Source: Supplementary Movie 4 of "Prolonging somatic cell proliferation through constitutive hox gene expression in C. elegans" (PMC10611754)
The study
The authors change the level of hox transcription factors, mainly LIN-39, in several somatic cell types of C. elegans and examine how the cells behave during larval development and in adults.

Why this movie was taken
It follows one living animal carrying the integrated transgene zhIs150[pbx-ACELp>lin-39::gfp], which drives LIN-39 fused to GFP from an anchor-cell enhancer with an added hox/pbx-site fragment. The anchor cell is a gonadal cell that normally stays arrested in G1. The animal is held in a microfluidic channel at 20 °C; recordings in this experiment ran from late L2 to young adulthood. Top: transmitted-light (DIC) view. Bottom: fluorescence in grey, showing LIN-39::GFP, probably as a maximum projection. Stacks were taken every 15 min; the printed clock appears to be hours:minutes (03:00 to 47:30 in the frames seen). Scale bar probably 20 µm, from the related figure.

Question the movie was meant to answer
What happens over time to the cell expressing LIN-39::GFP, and to its GFP signal?

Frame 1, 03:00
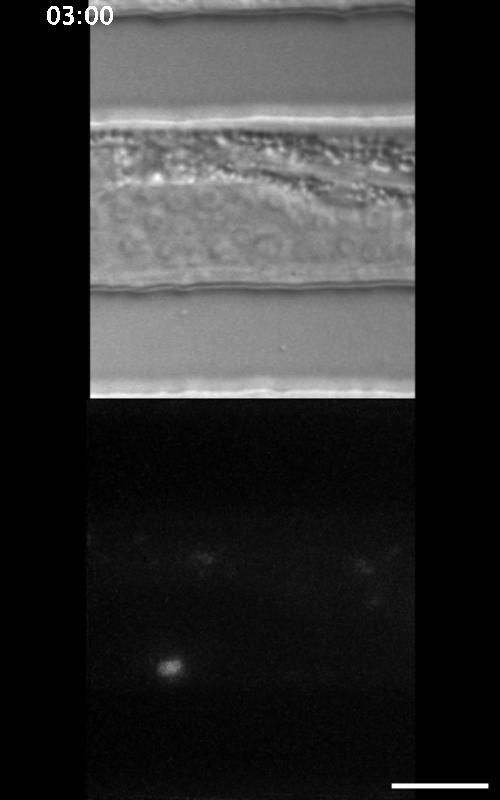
The anchor cell is a single specialised cell of the ventral somatic gonad. In wild-type larvae it stays in G1, secretes the EGF-like signal LIN-3 to induce the vulval precursors beneath it, and breaches the basement membranes to join gonad to vulva. LIN-39 is a Hox transcription factor that normally acts in those vulval precursors, where it helps keep them competent to divide and respond to induction. Here the transgene drives LIN-39::GFP in the anchor cell, testing whether a Hox factor can disturb its arrest. The added hox/pbx site may let LIN-39 reinforce its own expression, though that is my inference from the design.

At 03:00 one cell is clearly expressing the fusion protein. LIN-39::GFP forms a single compact spot about 4 µm long and 3 µm wide, as expected for a transcription factor concentrated in one nucleus. This cell lies at the ventral margin of the gonad, where an anchor cell should be, beneath tissue whose round nuclei are probably mostly germ cells. The granular intestine lies dorsally, and its much weaker specks are probably gut-granule autofluorescence. The cell therefore appears undivided and already carries LIN-39, but one frame cannot show whether it is still in G1 or preparing to cycle.

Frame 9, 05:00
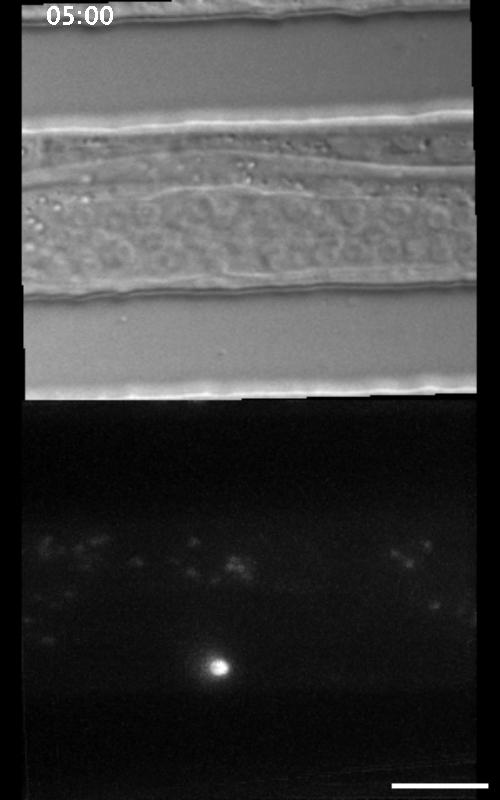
The anchor cell is accumulating LIN-39::GFP while remaining a single cell. Its nuclear signal rises over most of these two hours, from a modest, slightly elongated spot to a much brighter, rounder one. The autofluorescent gut granules gain far less, so a change in imaging is unlikely to explain most of the rise, although DIC shows the focal plane shifting through the animal. The enhancer is probably active, with new fusion protein being made and imported into the nucleus faster than it is lost. The rise would fit LIN-39 reinforcing its own expression through the hox/pbx site, but normal strengthening of the anchor-cell enhancer as the cell matures would look the same.

No division is visible: the signal stays in one compact nucleus at the ventral gonad edge, and no bright pair of daughter nuclei appears. LIN-39 build-up has therefore not yet led to mitosis, but this reporter cannot tell whether the cell remains in G1 or has begun replicating its DNA.

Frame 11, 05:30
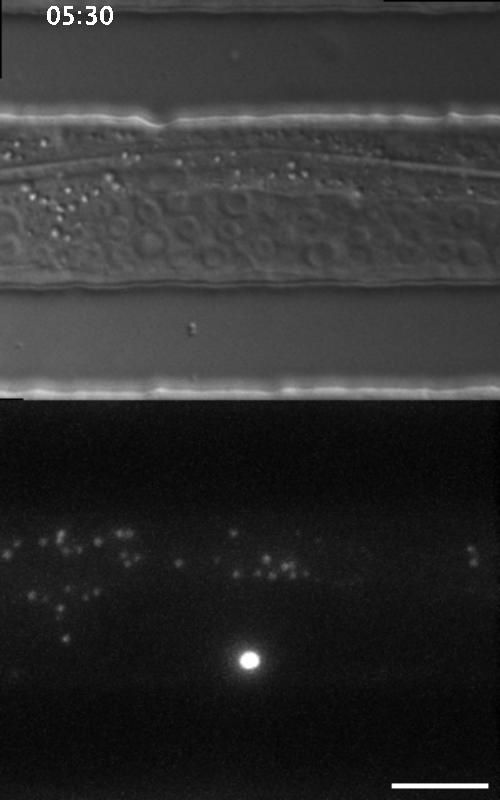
The anchor cell is still a single cell holding LIN-39 in its nucleus, with no sign of division over these 30 minutes. LIN-39::GFP stays in one compact, rounded spot at the ventral gonad edge. A mitotic cell would be expected to disperse some of this nuclear protein when its envelope breaks down and then show two daughter nuclei, and neither is seen, although a brief mitosis stage could be missed at 15-minute sampling.

The spot looks somewhat brighter and fuller by 05:30, which fits continued synthesis and nuclear import. This step is weaker evidence than the earlier rise, because the gut granules also become sharper and brighter, so better focus probably contributes, and the nuclear centre looks close to saturation. The apparent gain therefore cannot be read as nuclear growth or as S-phase entry.

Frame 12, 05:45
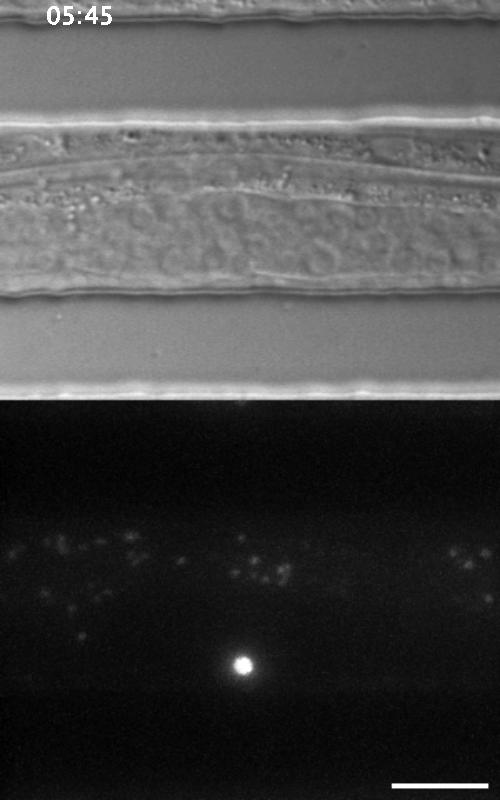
The anchor cell has not divided in these 15 minutes and still holds LIN-39::GFP in one compact, round nucleus at the ventral gonad edge. The fusion protein has neither spread through the cell, as might be expected if the nuclear envelope broke down, nor separated into two daughter nuclei. The cell is therefore most likely still in interphase, although the reporter cannot distinguish G1 from S or G2.

LIN-39::GFP looks marginally less intense, but the gut granules fade as well and the DIC view has moved to a different depth, with the germline nuclei now blurred. This is better explained by focus than by protein loss, and it supports treating the small gain at 05:30 cautiously. The nucleus and granules shift only slightly and not all in the same direction, which fits small body or gut movements rather than anchor-cell migration. LIN-39 remains high, with no visible mitotic response yet.

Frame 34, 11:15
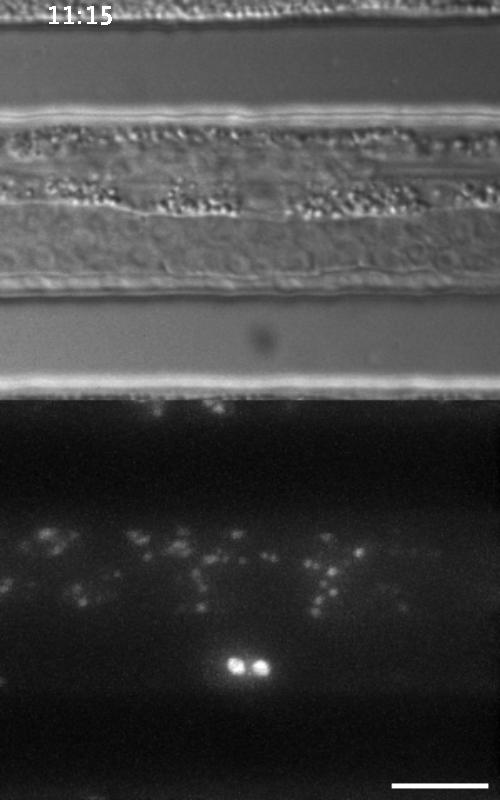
The anchor cell escapes its G1 arrest and divides. LIN-39::GFP stays in one large, round nucleus about 5 µm across through 09:30. At 09:45 it suddenly becomes dimmer at its centre and spreads into a wider, soft-edged cloud while the gut granules stay as bright, which is what nuclear-envelope breakdown would do to a nuclear protein. By 10:00 it is concentrated again, in two smaller nuclei of similar size and brightness, each about 3.5 µm across and 6–7 µm apart along the body axis; they settle to about 5 µm apart by 11:15. Mitosis therefore falls between 09:30 and 10:00, after hours of high LIN-39, and both daughters re-import the protein. DIC does not resolve a cleavage furrow, so nuclear division is clearer than cytokinesis.

A neighbour switching on the transgene is an unlikely alternative. A very faint nucleus-like spot does lie beside the anchor cell from about 08:15, but it can still be seen next to the two bright nuclei at 10:00, so it did not become one of them. The timing fits LIN-39 driving cell-cycle entry, perhaps through cyclins or CDKs, but the reporter alone cannot show this. Both nuclei stay bright, so LIN-39 has not been shut off after division.

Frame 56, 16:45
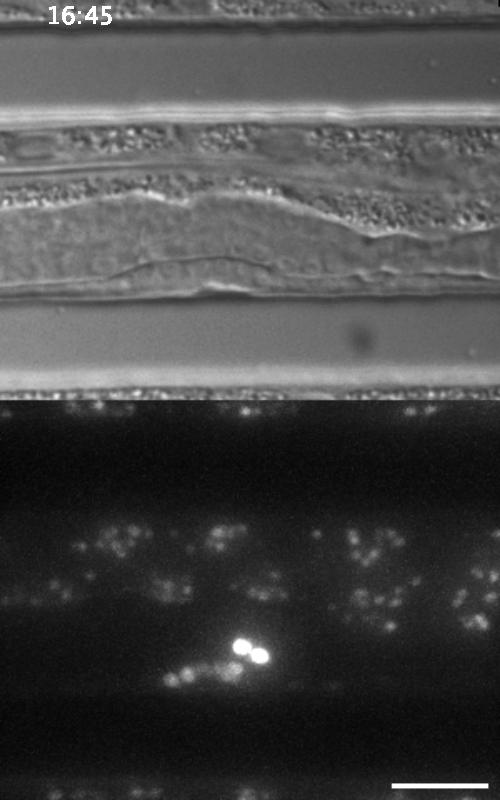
The anchor cell's two daughters keep making LIN-39 but do not divide again over these 5.5 hours. Two nuclei persist, and their LIN-39::GFP becomes brighter and probably saturated. One round of division has therefore not led to rapid, continuous cycling so far, though their cycle phase remains unknown. The nuclei move closer together and tilt only as the tissue below rises, so they are probably carried by vulval morphogenesis.

A second population also switches on the fusion protein. Faint nuclei emerge in the ventral epithelium by about 13:00 and then strengthen into a row beneath the pair and extending to one side. Their gradual appearance and position identify them as probable vulval precursor descendants, not further anchor-cell progeny. Endogenous LIN-39 may activate the hox/pbx site there; why one side dominates is unclear. By 16:45 the epithelium arches toward the gonad above a ventral indentation, consistent with early vulval invagination, so vulval induction has evidently proceeded despite the extra anchor-cell division.

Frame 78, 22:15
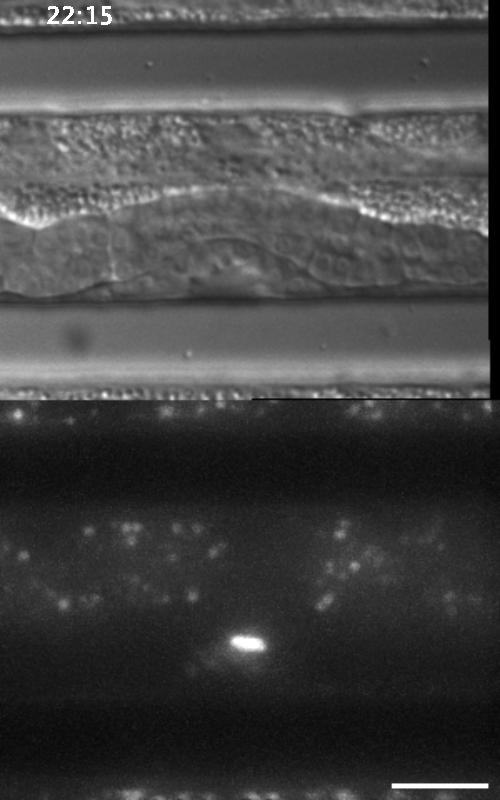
The vulva is invaginating further, and the anchor cell's daughters are being pressed together at its apex. The vulval epithelium rises from a shallow arch at 16:45 to a tall dome by 22:15, and its ventral cleft deepens and then widens, probably as the lumen opens. The daughters show no second division. Their nuclei can still be told apart at 20:15, then flatten against each other from about 20:30 and end as one thin bar about 7 µm long. Crowding plus saturated signal explains this better than nuclear fusion. In normal animals the anchor cell fuses with eight uterine neighbours in early L4 to form the uterine seam syncytium [PMC10328527], but no spread of LIN-39::GFP to other uterine nuclei is seen.

The probable vulval descendants lose the fusion protein: they are bright through about 19:30, fade from 20:30 and are almost dark by 22:15, while gut granules keep their brightness. Their expression was therefore transient, perhaps because endogenous LIN-39 input falls as they differentiate. The daughters remain bright, but their signal also shrinks: its saturated core is largest around 17:30–18:45 and less than half that area by 22:15. Flattening of the nuclei accounts for some of this, so a fall in LIN-39 is likely but not proven.

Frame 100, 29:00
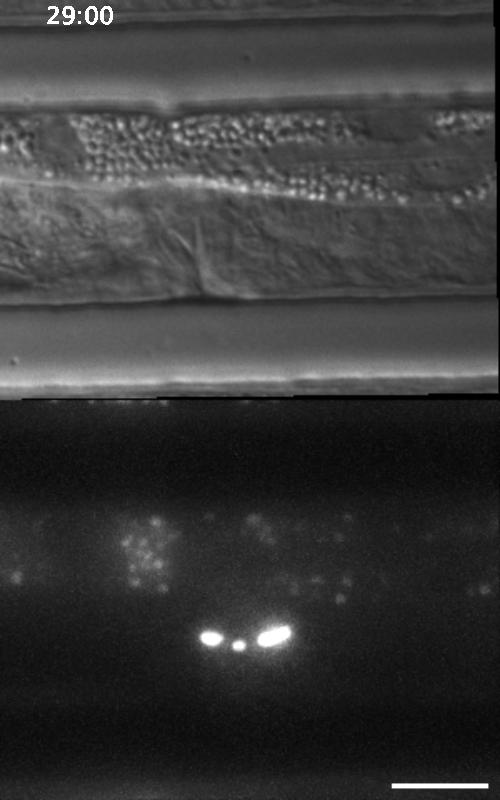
The anchor cell's two daughters rebuild LIN-39 and then probably enter a second mitosis. From 22:45 to 24:45 their crowded pair swells from about 7 × 2 to 9 × 4.5 µm and its saturated core grows more than fourfold, while gut granules do not brighten; this fits new LIN-39 synthesis and enlarging nuclei. The recording then skips to 26:15, when the two nuclei are resolved again, so they had been crowded rather than fused. They lie about 12 µm apart at 27:00 and 20 µm apart at 27:15, exactly as the oval vulval dome is drawn into a slanting slit. One mechanical event, perhaps eversion or the adult molt, probably pulls on both tissues. The nuclei become somewhat dimmer and are back to about 13 µm apart by 27:45.

At 28:00 LIN-39::GFP has left both compact nuclei and forms one dimmer, spindle-shaped cloud between their former positions, with gut granules still sharp. The same kind of dispersal accompanied the first division, so synchronous nuclear-envelope breakdown is the best reading. The single cloud suggests shared cytoplasm, perhaps through incomplete cytokinesis or cell fusion, though two touching cells could look similar.

LIN-39 is concentrated again at 28:15, in a small oval body and a larger diamond-shaped one. A third, small body is attached to the larger one at 28:30 and separate by 29:00. Two clean divisions should give four similar nuclei, so the small body may be a fragment from faulty segregation and the large one two overlapping nuclei. DNA is not labelled, so a brief nuclear rupture without division cannot be excluded.

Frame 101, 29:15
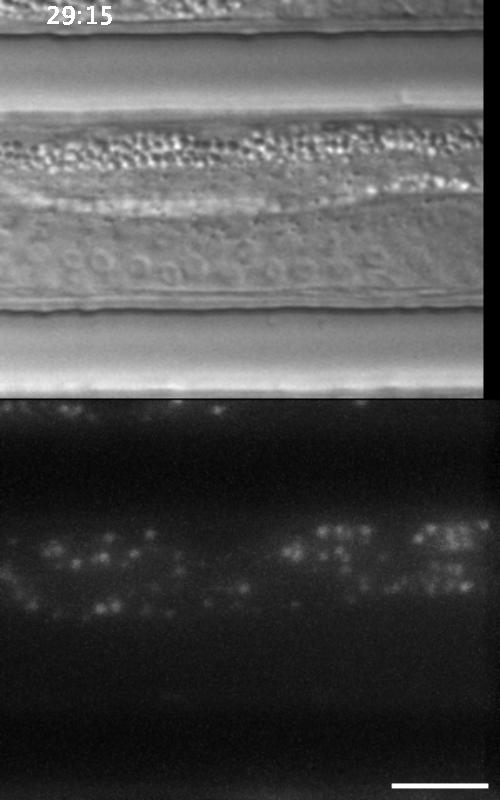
The anchor-cell descendants have most likely left the field because the worm slid along its channel, rather than losing LIN-39::GFP. The vulval slit disappears together with all three bright bodies, and the gonad beside the gut is now a stretch lined with round nuclei about 4–5 µm across, probably germ cells. Gut granules remain visible in a new arrangement, so fluorescence detection still works. Losing such a strong nuclear signal in 15 minutes would require extremely fast destruction, and would not explain the missing vulva. Movement fits an animal near the adult molt, when worms typically alternate between quiescence and activity, but its cause is not shown.

No comparably bright nucleus appears in this new stretch, including among the probable germ cells, so strong LIN-39::GFP expression seems confined to the vulval–uterine region, at least compared with the tissue seen here. Whether the three bodies at 29:00 resolve into separate nuclei, or the small one is a fragment, cannot be judged from this frame.

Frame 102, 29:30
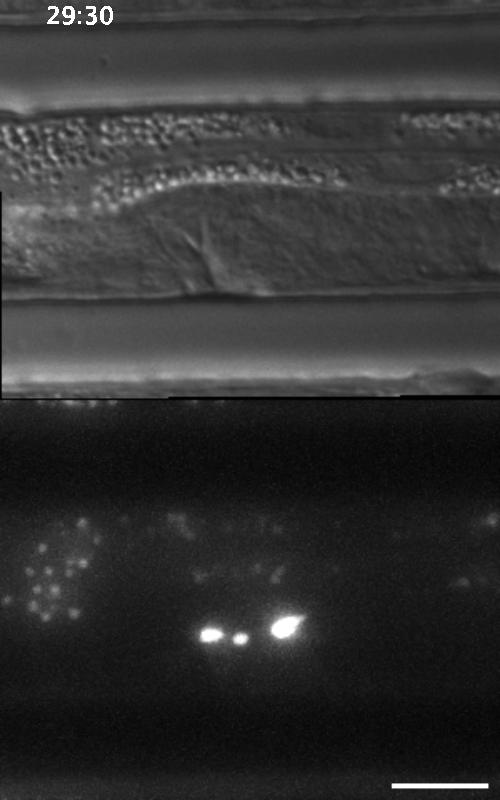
The worm has slid back in its channel, bringing the vulval slit and three strongly LIN-39::GFP-positive bodies into view together. This confirms that the loss at 29:15 was whole-animal movement, not protein destruction. The anchor-cell descendants have therefore kept their LIN-39 after the probable second mitosis, and they still lie at the inner end of the slit and in the adjoining uterine region.

LIN-39 remains in compact bodies with dark gaps between them, so nuclear envelopes have probably re-formed and re-imported it. The bodies are still unequal: one is about 5 µm long, a small one about 3 µm, and a larger one about 7 µm, tapering to a point. Two nuclei dividing cleanly should give four similar daughters, so either two overlap in the larger body or chromosomes segregated unevenly. The taper could be a stretched nucleus or a chromatin bridge, but saturation and the lack of a DNA label leave this open.

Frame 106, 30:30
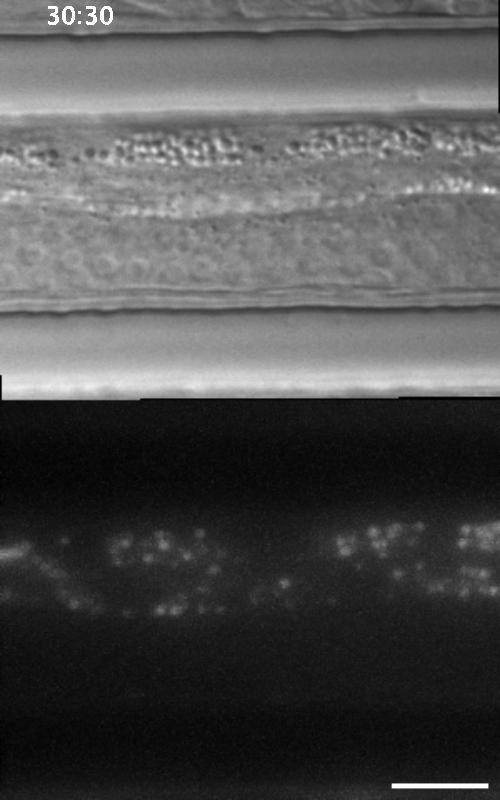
The anchor-cell descendants appear to have settled after the probable second mitosis. From 29:30 to 30:15, LIN-39::GFP stays in the same three compact bodies beside the vulval slit, with no new dispersal, splitting or clear fading. Because the unequal sizes and the taper on the largest body persist for at least 45 minutes, a brief anaphase snapshot is unlikely. A lasting cause fits better, such as a misshapen or overlapping nucleus, or uneven chromosome segregation with the small body as a micronucleus, but this remains a guess without a DNA marker. The slit also holds its shape, so vulval eversion makes no visible progress.

The intestine shifts relative to the vulva while these nuclei stay put, so gut movement or slight body motion continues. By 30:30 the worm has slid again, replacing the vulva with gonad containing round, probably germline nuclei. As at 29:15, no strongly LIN-39::GFP-positive nucleus appears there, so the loss from view is not evidence of protein degradation.

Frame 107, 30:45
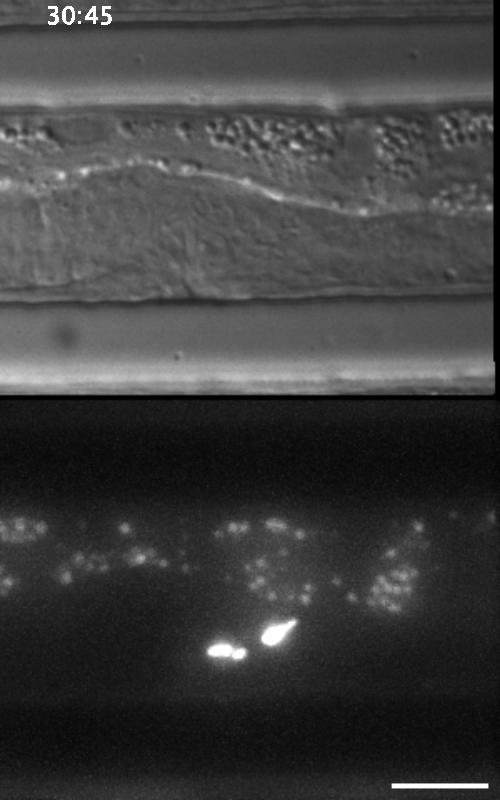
The worm has slid back again, and the anchor-cell descendants return with LIN-39::GFP still strongly nuclear, so their absence at 30:30 was whole-animal movement. No further division is evident: the same three unequal bodies lie in the uterine region just beside the vulva, now marked by a narrow slit and a small ventral notch. The intermediate body (about 5 µm) and the small one (about 3 µm) now nearly touch, while the largest still tapers to a point directed toward the gut.

The small body has changed partners rather than returned to its source. It first separated from the largest body at 28:30–29:00 and was divided from the intermediate one by a dark gap until 30:15, so it is not simply a lobe of that nucleus. Saturated signal could still hide a narrow gap between them now. If it is a nuclear fragment, the largest nucleus is the likelier parent. The taper has now lasted over an hour and survived the worm's movements, which argues against an ongoing anaphase. It could reflect a trapped chromatin bridge or squeezing by neighbouring uterine tissue; without a DNA or membrane marker, neither can be confirmed.

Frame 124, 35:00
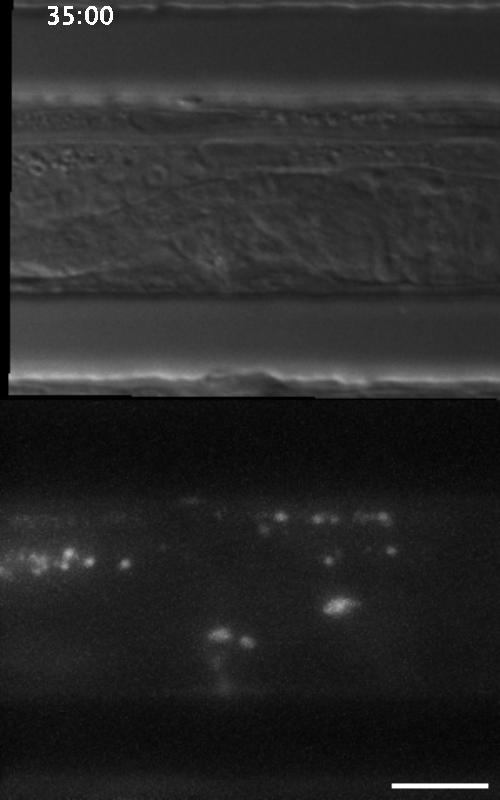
The anchor-cell descendants are losing LIN-39::GFP without dividing again. The three bodies fade from saturated at 30:45 to about gut-granule brightness by 35:00, the pair beside the vulva falling further than the largest nucleus. The granules do not dim comparably, so focus or bleaching alone is unlikely. Production has probably fallen below protein loss, perhaps as the anchor-cell enhancer shuts down near adulthood. Any autoregulation is evidently insufficient to sustain the level.

The largest nucleus also moves away from the vulva. Its tapered end lengthens into a rod about 11 µm long by 32:15–32:45, then it shortens to about 7–8 µm by 33:30 and drifts outward until about 22 µm separates it from the other two. This sequence resembles a nucleus being squeezed or pulled through a narrow space, so the taper was a passing stage of nuclear reshaping. Normal uterine seam nuclei also move outward, but its membership there is unproven. The small body separates slightly from its neighbour and persists, still compatible with a micronucleus. The faint ventral signal beneath the pair may be vulval expression or autofluorescence.

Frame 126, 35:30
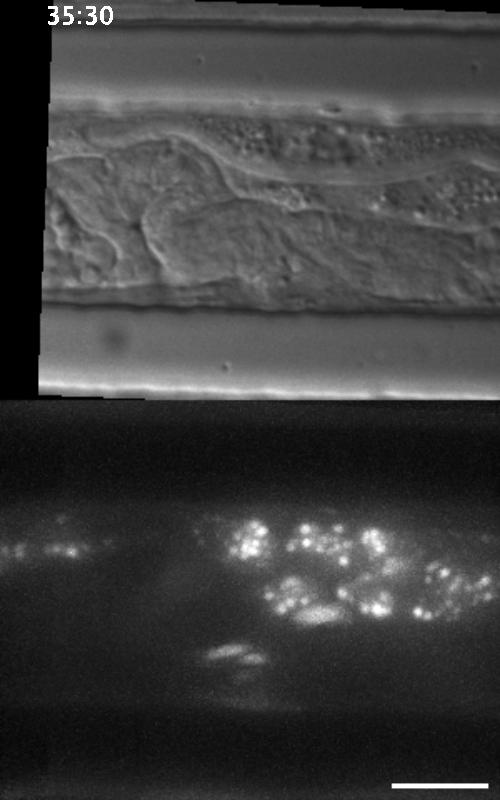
The anchor-cell descendants keep their three LIN-39::GFP-positive bodies and do not divide, but the tissue around them is rearranged abruptly. They barely change until 35:15 while the gut slides past. By 35:30 all three are drawn out along the body axis: the outer one from about 8 to 10–11 µm, and the larger of the vulval pair from about 5 to 9–10 µm. Such a simultaneous change favours a shared mechanical cause, such as body-wall or gut movement compressing the uterine region, although a roll of the worm could also show flattened nuclei from another angle. The outer body also lies slightly closer to the pair, so its earlier outward drift does not continue here.

Granule-rich intestine now presses into this region, and large curved gonadal boundaries become visible, probably displaced or newly in focus rather than grown within 15 minutes. The bodies look brighter, but granules and background rise too, so renewed LIN-39 synthesis is not supported.

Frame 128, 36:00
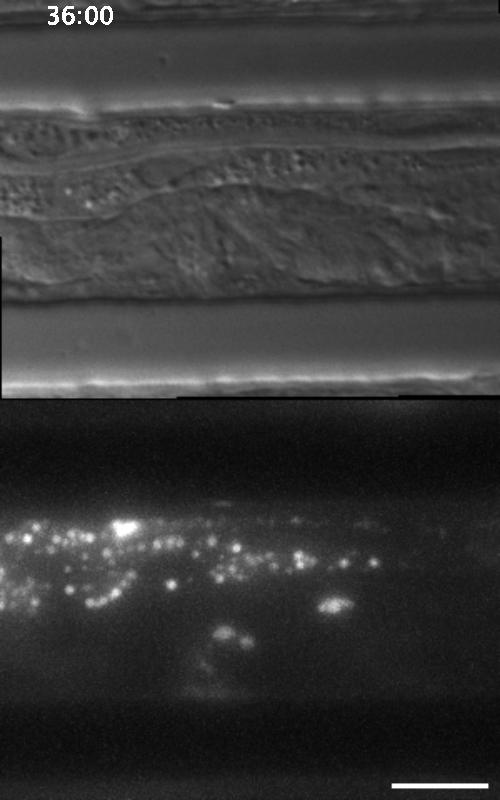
The anchor-cell descendants were deformed only briefly at 35:30: their nuclei recoil within 15 minutes and do not divide. By 35:45 the larger body of the vulval pair has shortened from 9–10 to about 4–5 µm, and the outer one from 10–11 to about 7 µm. Both hold these shapes at 36:00. This rapid, shared reversal strengthens a mechanical cause, such as transient squeezing or a change in body orientation, and argues against a mitotic shape change.

The outer body again lies farther from the pair, about 24 µm instead of 20–21 µm, so its approach at 35:30 was probably part of the same distortion. Whether it is actively migrating or merely carried by the tissue remains open. The curved gonadal boundary slides away from the vulva and out of view, and the gut straightens, so the internal organs are still moving. LIN-39::GFP persists in all three bodies without clear net change, and no new nucleus appears.

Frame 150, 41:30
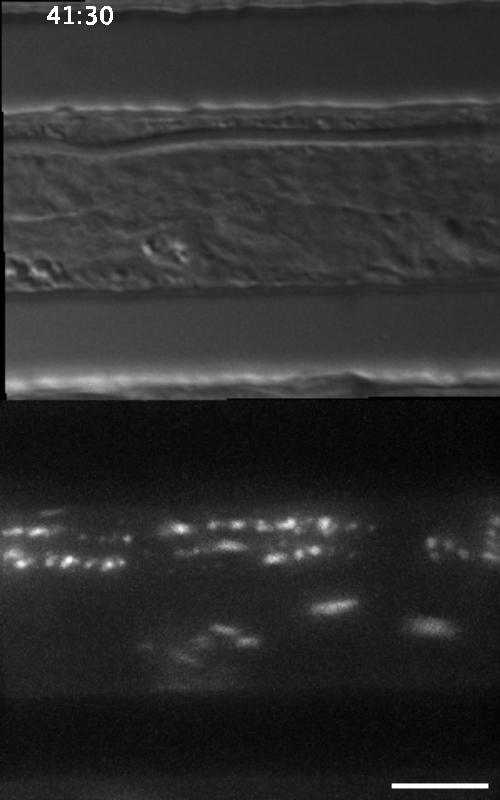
The anchor-cell descendants keep their LIN-39::GFP and show no further division. The vulval pair and the outer body persist with no clear net change in LIN-39 even as gut signal varies strongly with intestinal movement, so the steep loss before 35:00 has levelled off. The outer body stays roughly 20–24 µm away, so its earlier outward movement has stalled. By 41:30 all three bodies look stretched along the body axis, but so do the gut granules, which points to movement during the stack rather than a nuclear response.

A fourth body switches on beyond the outer one. It is barely detectable at 39:00, in a region that was in view but dark until 38:45, and its brightness more than doubles between 39:15 and 40:30, when it is round and about 4 µm across, like a nucleus. The known bodies did not split to form it. It is probably another uterine nucleus gaining LIN-39::GFP, either by its own expression or by sharing cytoplasm with the anchor-cell descendants; a nucleus moving into the imaged depth remains possible. It lies about 30 µm from the outer body and only about 20 µm at 41:30, in the frame distorted by movement.

The gut becomes a thinner dorsal band, probably displaced by the expanding gonad or by body movement. A curved ventral signal beneath the pair persists, compatible with vulval expression or autofluorescence.

